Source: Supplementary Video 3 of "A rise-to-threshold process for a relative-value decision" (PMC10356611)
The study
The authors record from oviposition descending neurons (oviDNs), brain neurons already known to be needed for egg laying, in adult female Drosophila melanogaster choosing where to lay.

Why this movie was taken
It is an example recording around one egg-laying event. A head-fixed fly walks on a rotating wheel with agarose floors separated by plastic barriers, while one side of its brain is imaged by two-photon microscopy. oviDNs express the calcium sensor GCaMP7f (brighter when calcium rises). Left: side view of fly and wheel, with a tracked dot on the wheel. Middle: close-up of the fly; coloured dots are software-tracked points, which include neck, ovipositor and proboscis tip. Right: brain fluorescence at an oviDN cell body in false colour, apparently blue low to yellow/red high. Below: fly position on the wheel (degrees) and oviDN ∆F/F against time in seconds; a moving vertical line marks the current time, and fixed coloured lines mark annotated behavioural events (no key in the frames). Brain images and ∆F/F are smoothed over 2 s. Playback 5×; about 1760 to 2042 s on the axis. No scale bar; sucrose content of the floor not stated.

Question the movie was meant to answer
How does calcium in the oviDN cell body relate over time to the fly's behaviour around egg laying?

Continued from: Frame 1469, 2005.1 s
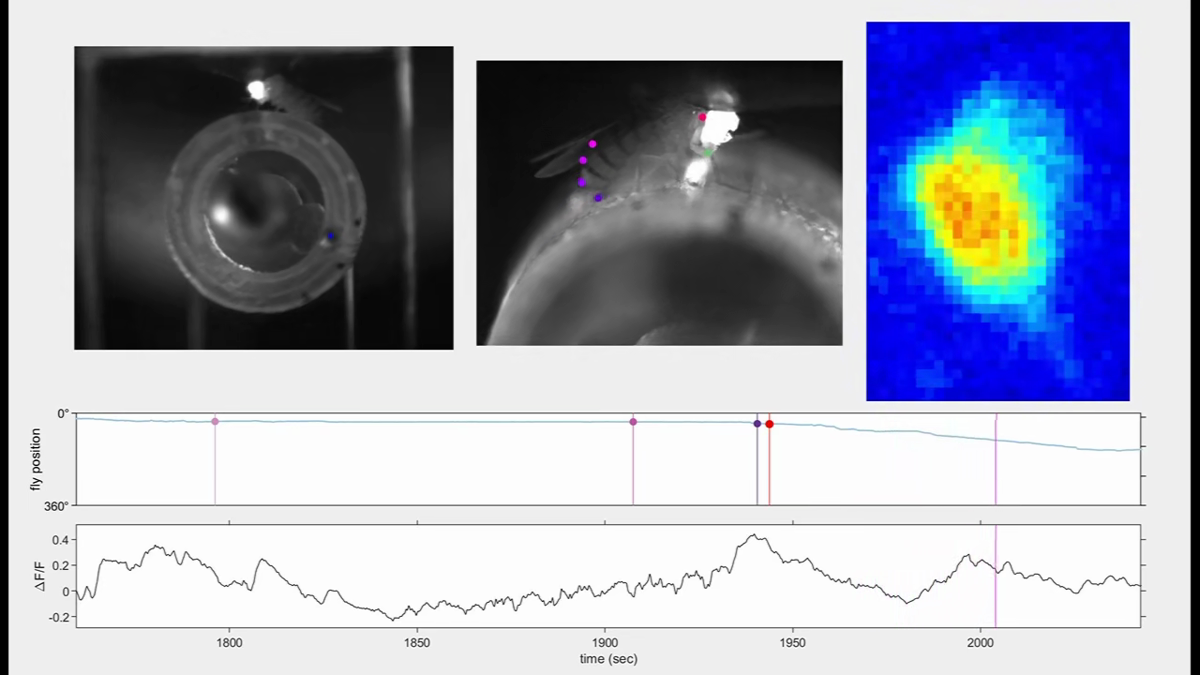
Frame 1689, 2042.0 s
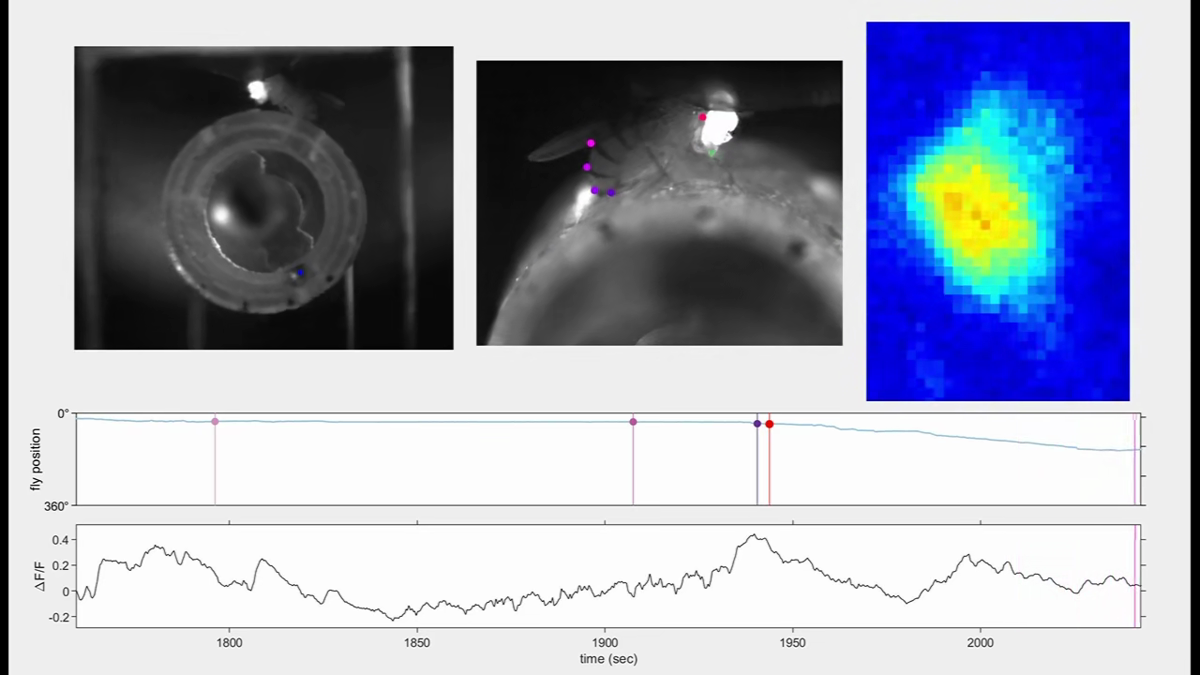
The oviDN has come back close to baseline, and the fly has stopped walking without laying another visible egg. She lifted her abdomen once more near 2007–2009 s with ∆F/F at about 0.2, then curled it tightly within 2 s. Calcium fell through that curl to about zero near 2026 s while she advanced about 40° by 2031 s. It had begun to recover before she stopped, reached only about 0.1 and is now near 0.05. Over the last few seconds the soma's core dims slightly as ∆F/F slips, most simply a small easing of spiking or synaptic drive.

Her abdomen is curled farther forward than at 2005 s, with the ovipositor tip tucked under her near the agarose, although calcium is lower. This again separates the bend from somatic calcium level; it may be searching, probing, cleaning or simply her standing posture.

Across the movie, calcium fell to a trough, ramped up over almost 100 s and peaked just before the egg emerged. That suits a slowly building drive toward laying, but one egg cannot establish a threshold or causation.

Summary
OviDNs carry a brain signal to the ventral nerve cord, where motor circuits bend the abdomen and drive laying; GCaMP7f in the soma reports their calcium slowly. The fly began tightly curled with ∆F/F near zero (1759–1763 s). Calcium rose to about 0.35 near 1780 s as she uncurled, fell almost to zero by 1806 s, and rebounded to about 0.25 near 1809 s as her abdominal tip lifted. It then sank to −0.2 near 1843 s while her abdomen was at its longest on a nearly still wheel, probably while ovulating. From there it climbed slowly as she drew in the ovipositor and rhythmically extended her proboscis; lasting bending resumed at about 1907.5 s. Calcium accelerated after about 1934 s to 0.44 near 1940 s, the abdomen then dropped into its final bend, and an egg emerged from about 1942 s. Calcium fell to −0.1 near 1980 s with the abdomen tightly curled, swung to nearly 0.3 at about 1997 s, and ended near 0.05. Slowly building net excitation, released into a final bend and expulsion, would fit the ramp.

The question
OviDN calcium fell to a trough about 100 s before laying, rose gradually, peaked about 2 s before the egg began to show and 4 s before the probable deposition mark, then declined. It therefore did not appear only at expulsion, nor did it simply follow posture or walking. The study's other unstimulated recording of a laying (Supplementary Video 4) repeats the main order: a trough with an extended abdomen, a final climb to nearly 0.5 just before the laying mark, a fall, and a rebound to about 0.3 without an egg. There the recovery is interrupted by an earlier peak, so the ramp need not be smooth. Other work from these authors describes the same dip at ovulation, fluctuation during search and threshold crossing just before the final bend (PMC9616500). This movie alone answers partly: the event lines are unlabelled, smoothing blurs timing by about 2 s, the soma's shape shifts before 1765 s, and one egg cannot establish a threshold or causation.

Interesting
1. The trough falls at the end of a long abdominal stretch: neck-to-tip distance is greatest from about 1812 to 1842 s and shortens from the calcium minimum onward. Ovulation may inhibit oviDNs, with recovery starting once the egg reaches the uterus. I am fairly sure of the timing and only moderately sure of the cause; a short contraction at 1825–1830 s came with a small calcium rebound. Imaging the oviduct, or triggering ovulation, during recording would test it.

2. Tight curling occurs at ∆F/F anywhere from about −0.1 to 0.25, and the steep rise before laying accompanies a partial opening of the abdomen, not a bend. Other descending neurons may hold the curl, it may be a standing posture, or oviDNs may matter only for starting or completing the laying bend. I am fairly sure of the dissociation in the soma; axons could differ. Axonal recording and brief silencing during a held bend would test it.

3. Peaks near 0.35 (1780 s) and 0.3 (1997 s) produced no visible egg. They may lie below a threshold, or no egg was in the uterus. In the study's stimulation movie (Supplementary Video 5), four strong evoked rises gave one marked egg, and only after an abdominal stretch like that seen here. That suggests a ready egg matters as much as calcium height, but the two remain mixed in this fly. Graded stimulation with and without a uterine egg would separate them.

